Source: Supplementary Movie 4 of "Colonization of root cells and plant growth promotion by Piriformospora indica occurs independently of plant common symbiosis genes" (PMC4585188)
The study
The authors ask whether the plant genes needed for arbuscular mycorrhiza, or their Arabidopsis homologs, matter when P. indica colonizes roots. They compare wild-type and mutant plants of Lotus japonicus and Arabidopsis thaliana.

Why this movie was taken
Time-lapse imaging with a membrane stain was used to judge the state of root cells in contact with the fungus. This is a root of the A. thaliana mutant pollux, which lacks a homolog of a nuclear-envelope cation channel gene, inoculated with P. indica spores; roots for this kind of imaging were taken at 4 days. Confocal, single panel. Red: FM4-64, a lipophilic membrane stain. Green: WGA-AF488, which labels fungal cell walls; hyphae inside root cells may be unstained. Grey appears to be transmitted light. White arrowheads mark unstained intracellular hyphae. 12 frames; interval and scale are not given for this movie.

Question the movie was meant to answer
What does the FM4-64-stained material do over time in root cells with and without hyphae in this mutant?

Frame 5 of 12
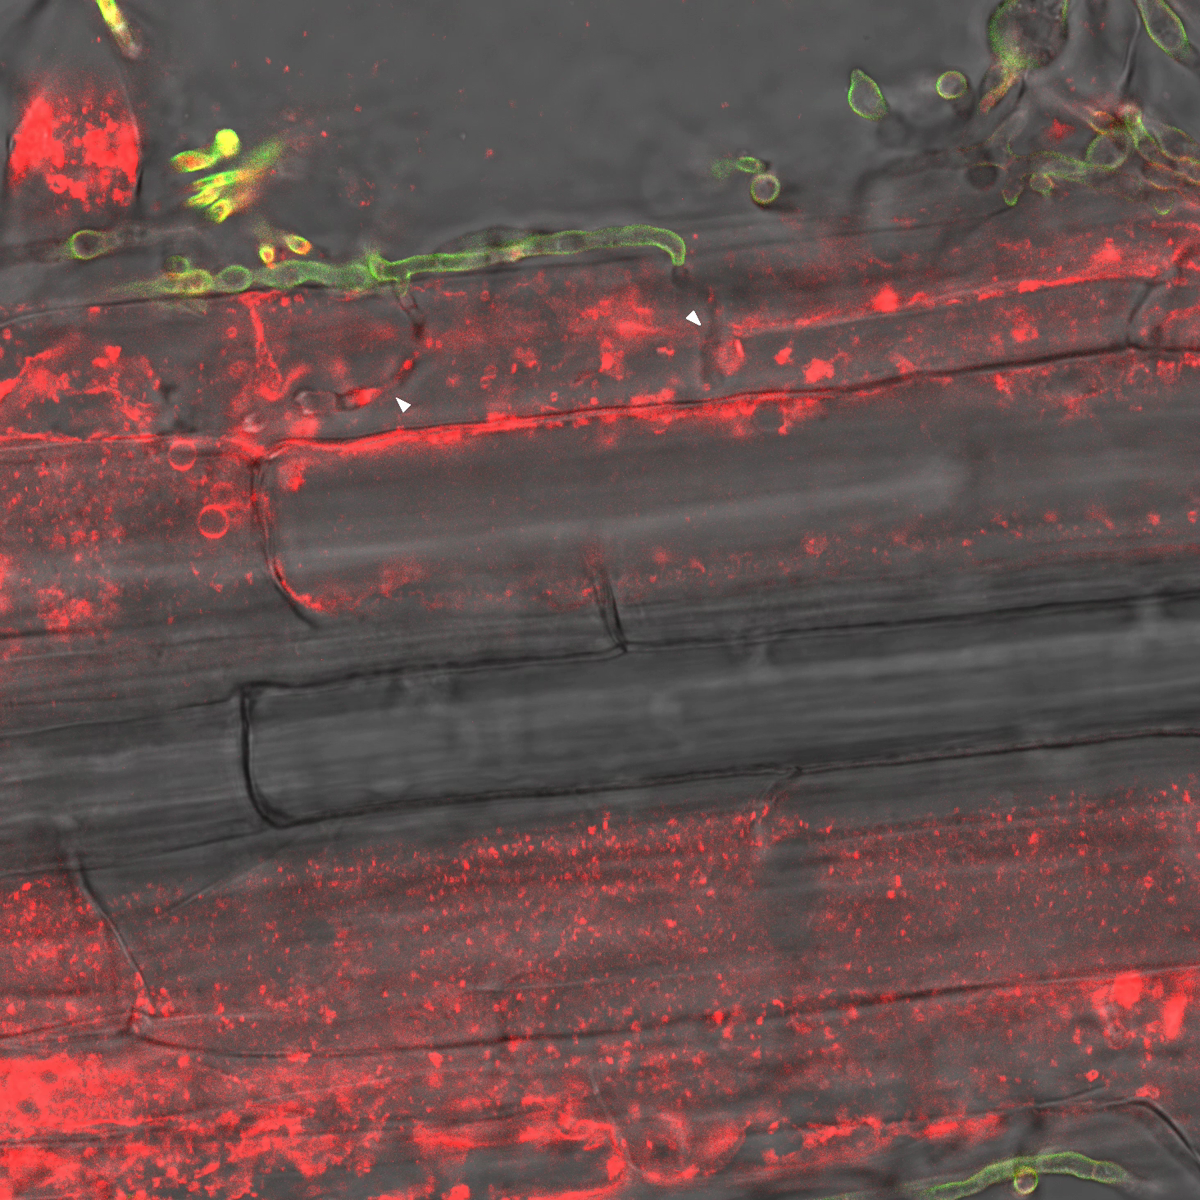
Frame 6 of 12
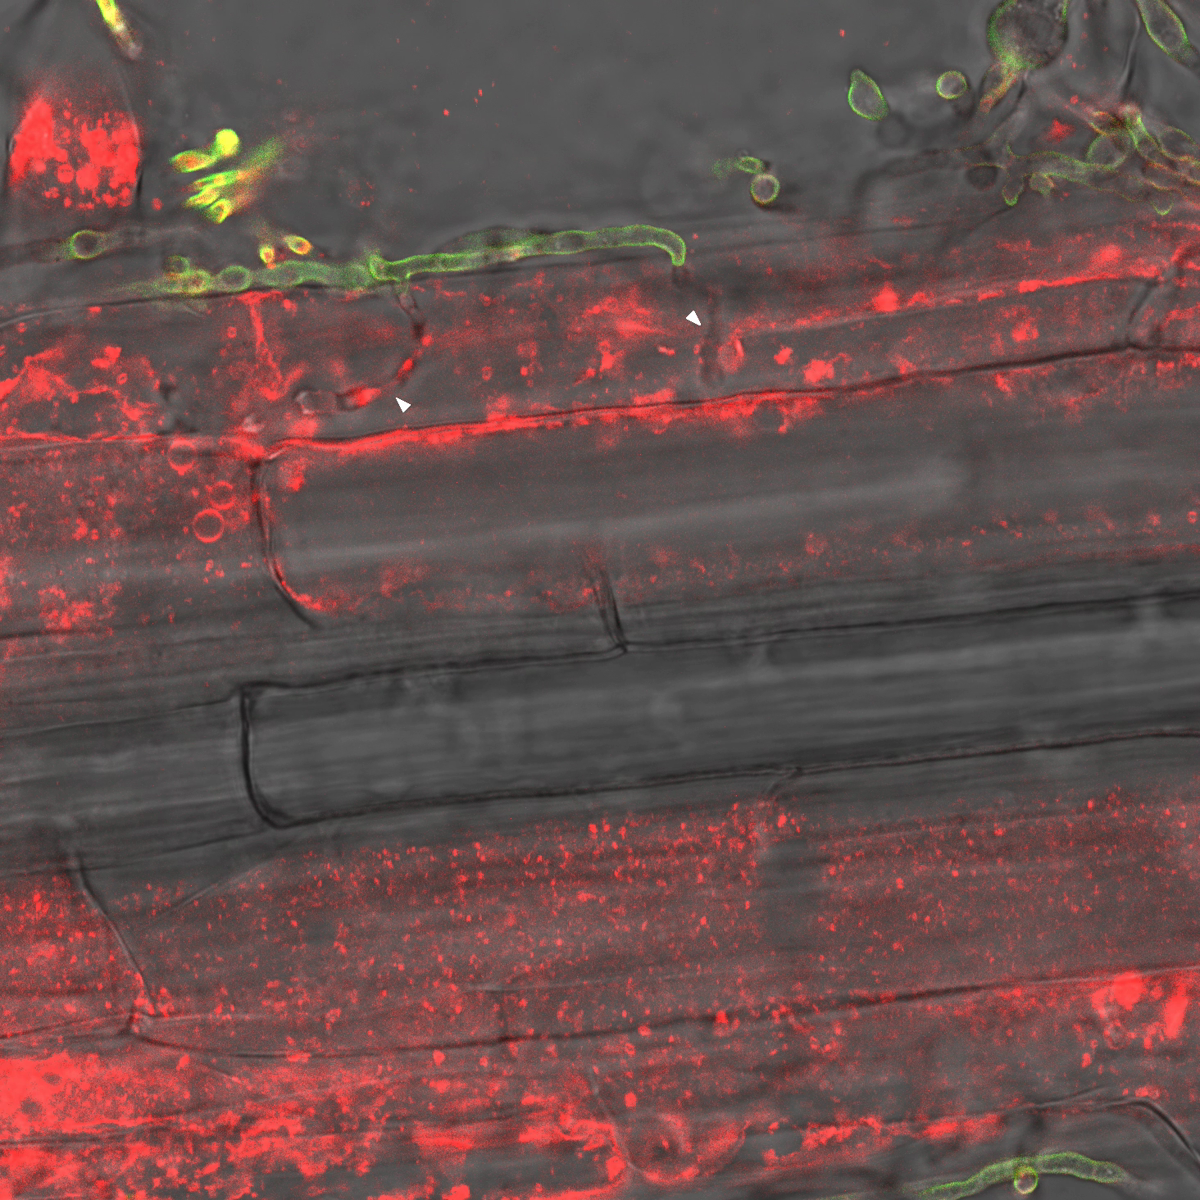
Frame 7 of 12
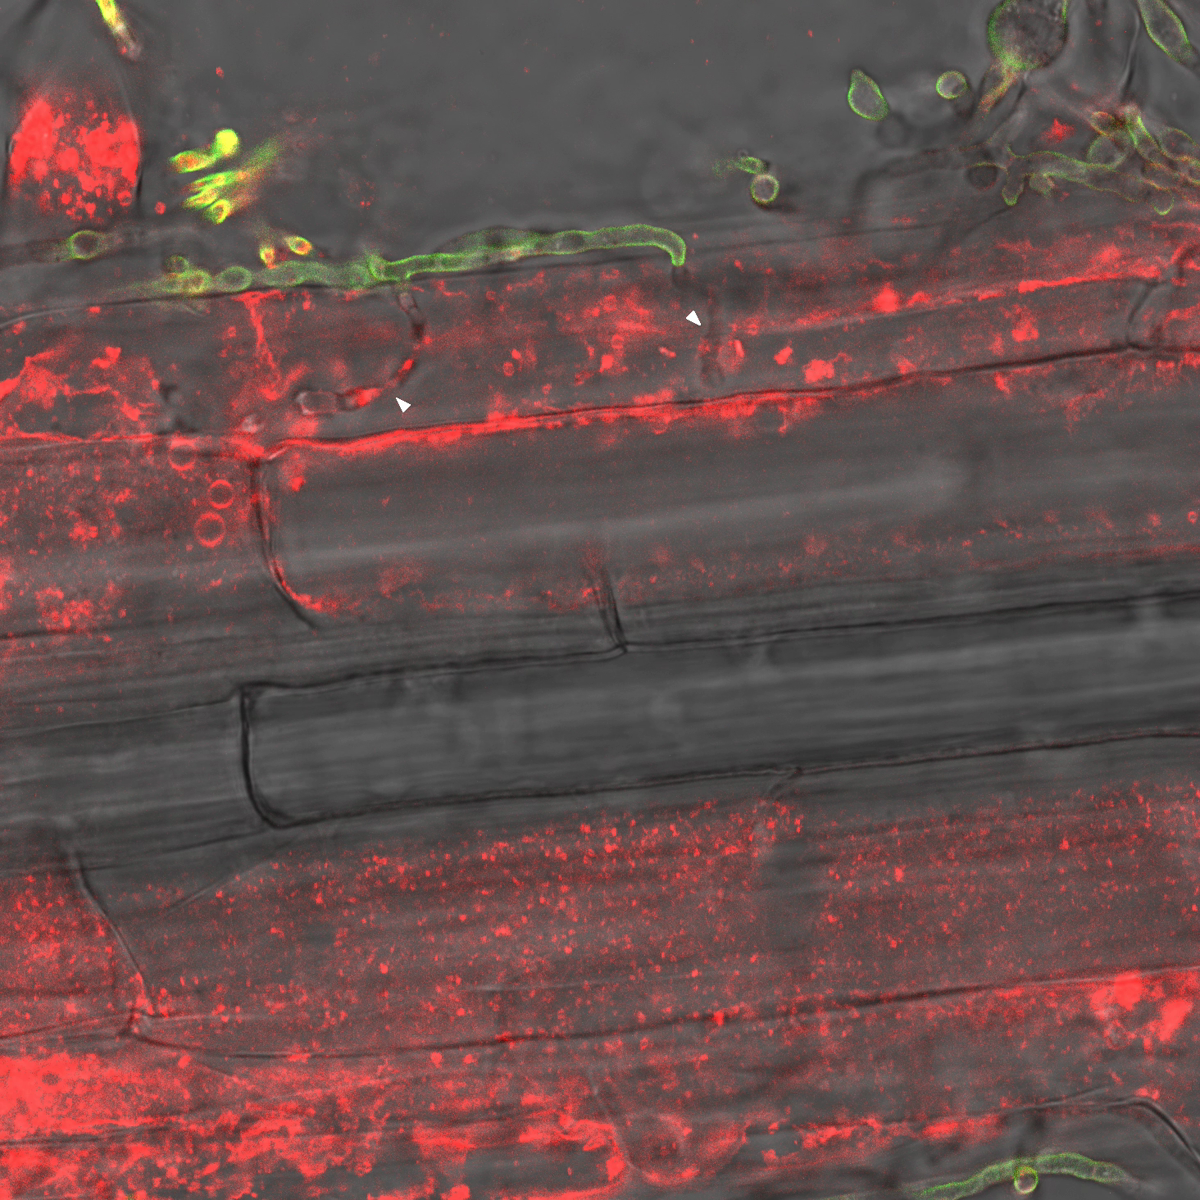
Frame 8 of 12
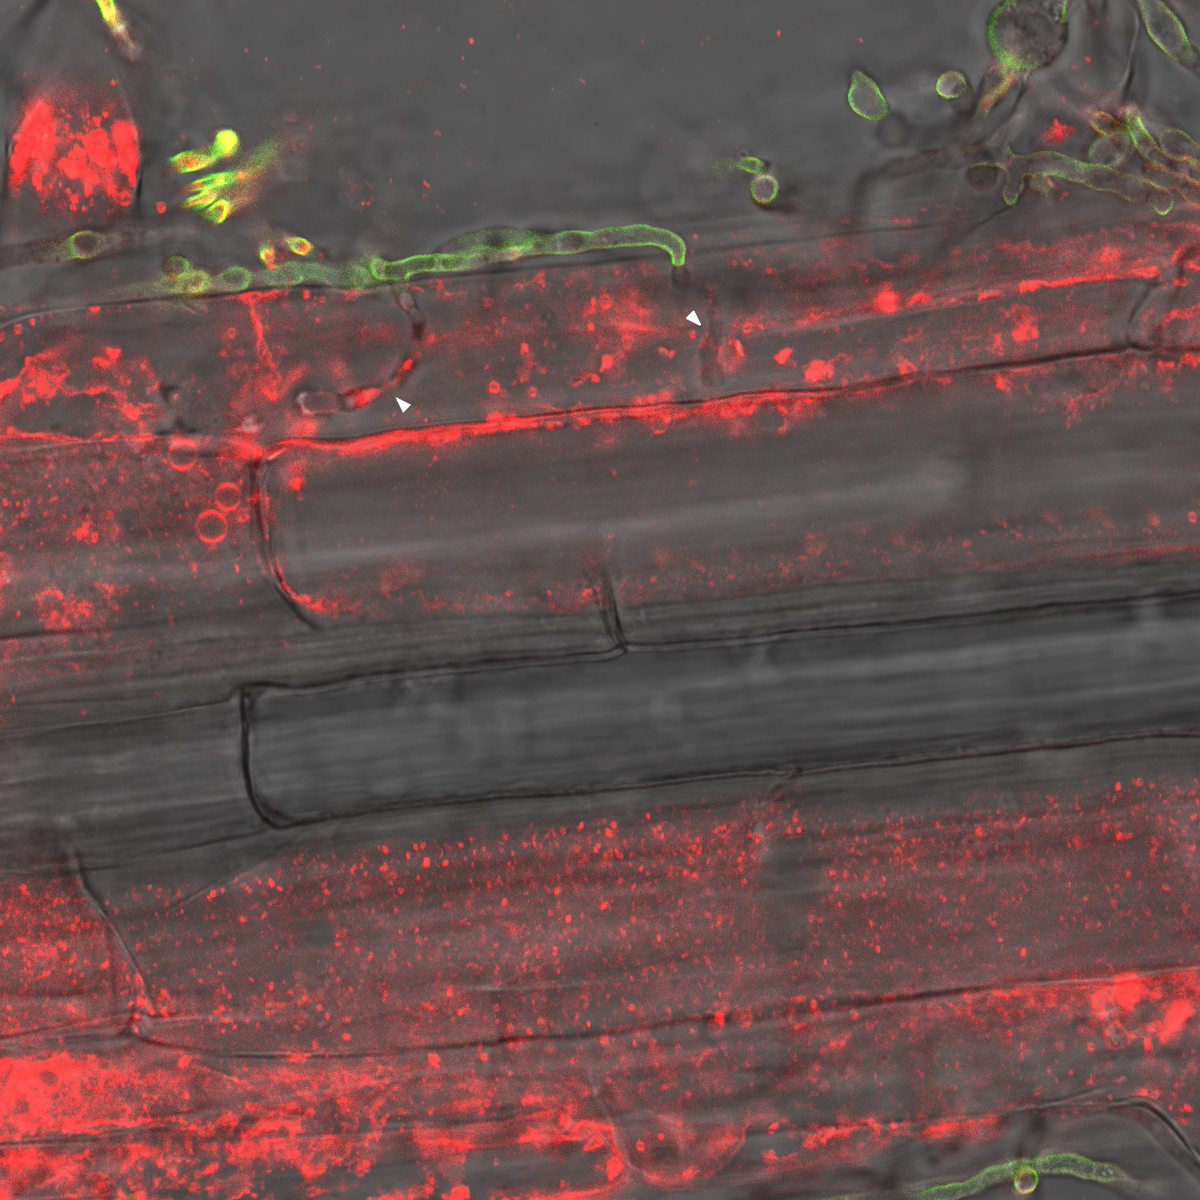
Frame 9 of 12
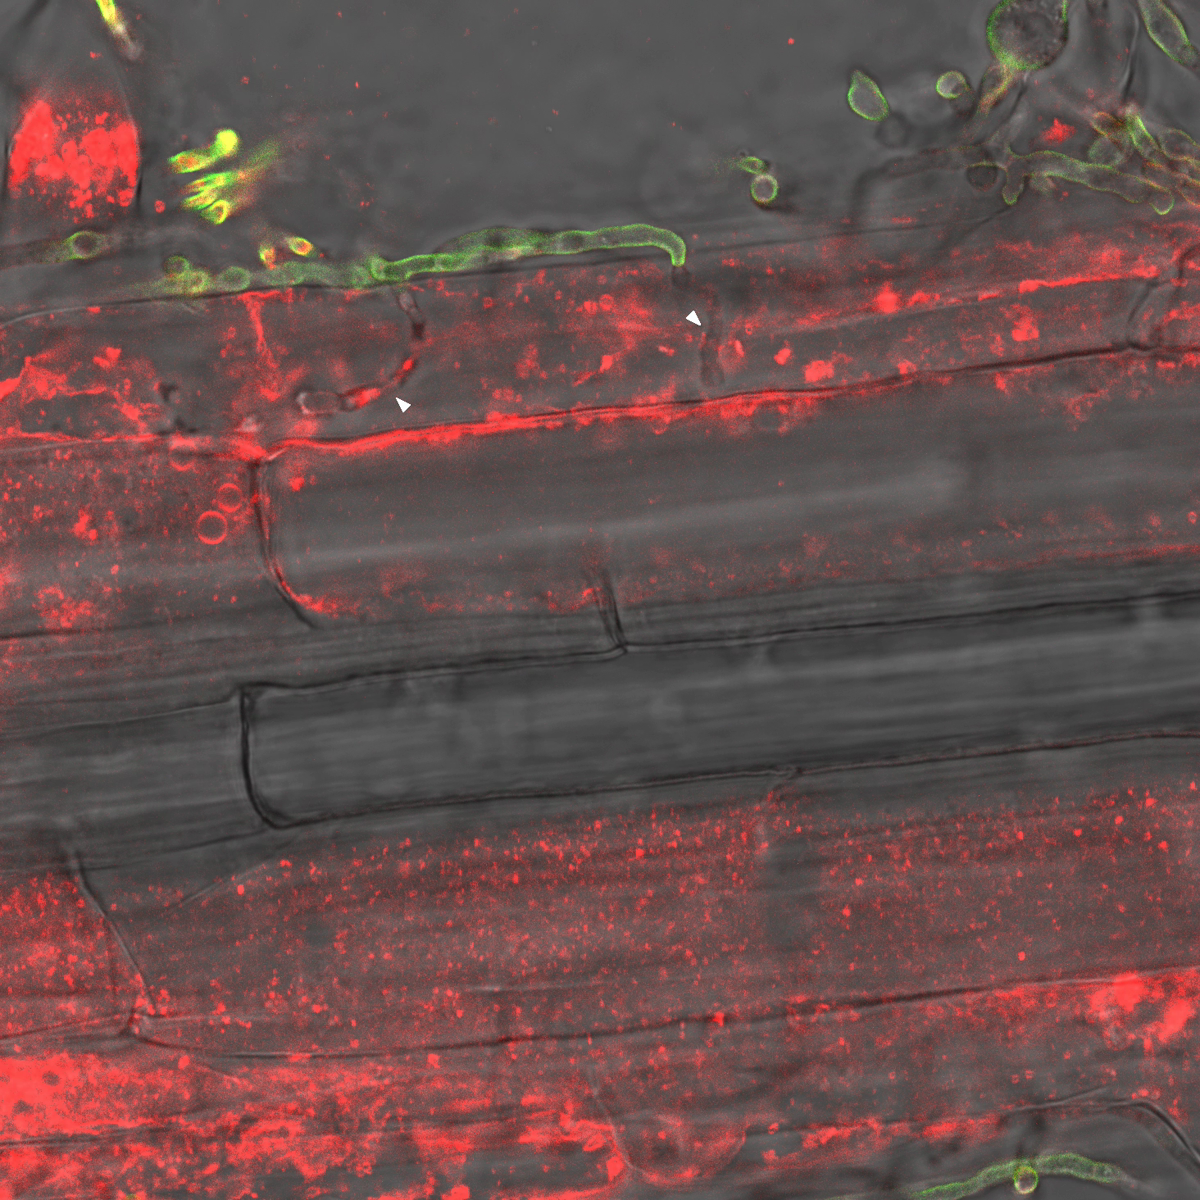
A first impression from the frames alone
The left hypha may continue as an unmarked, unstained chain of segments past the cross wall into the neighbouring cells. Seen: beyond the left arrowhead, the intracellular hypha ends in a pale, rounded segment. More pale rounded profiles with dark edges lie in line with it, at the cross wall and on the far side of it along the boundary wall, and they become clearer from about frame 5 to frame 12. They resemble the marked hypha in transmitted light and lack WGA label. Inference: the fungus may already have crossed into the next cell, or a second entry may exist. If so, the neighbours treated as having no hypha are not clean controls, and the similar vesicle motion there cannot be read as uninvaded behaviour. Alternative: refractile host bodies or wall corners coming into focus.

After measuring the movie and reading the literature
Possible unmarked fungal thread beyond a root-cell wall
Next to a marked fungal thread in one root, unmoving and unstained bright and dark bodies lie at and beyond a cross wall, but no visible link joins them to the thread, and one focal plane cannot tell fungus from light-bending plant wall.

The tests that would settle this (a z-stack, permeabilised WGA or a fluorescent fungus, and an uncolonized transmitted-light control) cannot be run on these files. What follows concerns one root, one field and four candidate profiles.

P. indica hyphae inside root cells escape the wall stain WGA, so here they can be recognised only by shape. The first reader suspected that the left marked hypha continues, unmarked, into neighbouring cells.

All four profiles are real: a bright dot at the foot of the cross wall, a pale strip along the boundary wall beyond it, and two dark haloed bodies in the next outer cell. Their local contrast (SD 15.6-21.0) is close to the marked tip's 20.5. None carries WGA signal (0.7-1.3, against 25.8 outside the root).

None of the four is traced to the marked hypha. Its last segment is rounded, and about 33 pixels without a visible link follow. In late frames that gap has less cross-sectional contrast (8.3) than every left-hypha segment (14.3-33.3). The test is weak, however: the known tip lies within the range of random cytoplasm (up to 15.8), and the early gap value was 12.7.

Nothing grows. All profiles are present in frame 1 and shift by less than one pixel per axis. Three of four gain contrast (1.21-1.31); the dot does not (1.01). Walls elsewhere also sharpen or blur steadily, which I read as focus drift.

For fungus: hyphal width, off-wall bodies and lack of label. Against: wall junctions are equally refractile, the marked hyphae's own focus behaviour spans both directions, and neither the dot nor the dark bodies has a consistent FM4-64 ring. Movie 1 shows a similar strip, equally ambiguous. I judge fungus and wall about equally likely, and continuation of this hypha about 15%.

The reader's "similar vesicle motion" next door was not confirmed: the red pattern changes less in the left outer neighbour (correlation 0.67 over six frames) than in the marked cell (0.49), and more in the inner-left cell (0.23). The cause is untested.

The source paper prints this field as its Figure 2 pollux panel, with the profiles unmarked and undiscussed. Movie 4 is compared with wild type, not with neighbours, so the worry about contaminated controls has limited force. Earlier barley work already describes inter- and intracellular growth and unlabelled hyphae in living cells. What remains is a caution: absence of a hypha cannot be assigned by eye from one plane.

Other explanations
1. The marked hypha crosses into the neighbour (about 15%). For: rough alignment, proximity. Against: rounded tip, no visible link, dot's focus differs. An out-of-plane passage is not excluded, and the early gap value (12.7) was close to the tip's.

2. A second hypha in the left cell or in the boundary wall (about 30%). For: bodies off the wall, strip of hyphal width, surface hyphae on that cell. Against: no entry seen, A-B path within the random range.

3. Wall junction, intercellular space or oblique wall (about 40%). For: dot and strip sit at the junction, other junctions are as refractile, similar strip in Movie 1. Against: A and B are not on a wall.

4. Papilla at a blocked penetration (about 10%). For: reported in barley with this fungus. Against: nothing here tests it.

5. Other host bodies such as debris (about 5%). For: low turnover in that cell. Against: hypha-like dark and bright pattern.

6. Growth during the clip: excluded. Noise or a passing vesicle: excluded for the static profiles, seen in 12 of 12 frames, though a ring vesicle overlaps the strip.

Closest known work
Nearest opened: PMC3192844 (passages), barley. Same: hyphae in living cells are not stained by WGA, and growth is described as inter- and intracellular; papillae are seen at some penetration attempts. Differs: host, and no tracing of cell-to-cell passage in the passages read. Left as new: only a possible instance in an Arabidopsis pollux root, unproven.

PMC4585188 (source, opened): same field, profiles printed but not discussed.

PMC6976535 (opened, passages): papillae with S. indica in barley; bears on the apposition rival only.

PMC4620400 and PMC3334895 (opened by keyword): no matching passage.

PMC1697834: tried, not in the open collection. PMC12671557: search opening only, not opened.

Eight searches found no paper on this exact case.

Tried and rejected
- Focus trajectory as a hypha signature: rejected; marked hyphae span 0.81-1.32.
- Local contrast as a signature: rejected; wall junctions match it.
- Right hypha in a check: the window included the arrowhead; repeated without it.
- Gap test by cross-sectional contrast: kept only as weak evidence, because the known tip falls inside the random range.
- FM4-64 ring test: not decisive; tip and bodies were not measured with the same formula.
- FM4-64 exclusion from dark bodies: not discriminating in a red-poor area.
- My earlier wording that cells on both sides show moving vesicles: withdrawn; the left outer neighbour turns over less than the marked cell.
- Movies 2 and 3 as absence controls: no usable transmitted light.
- Caveat: grey comes from the blue channel of a compressed overlay, with some red leakage, more so in early frames.

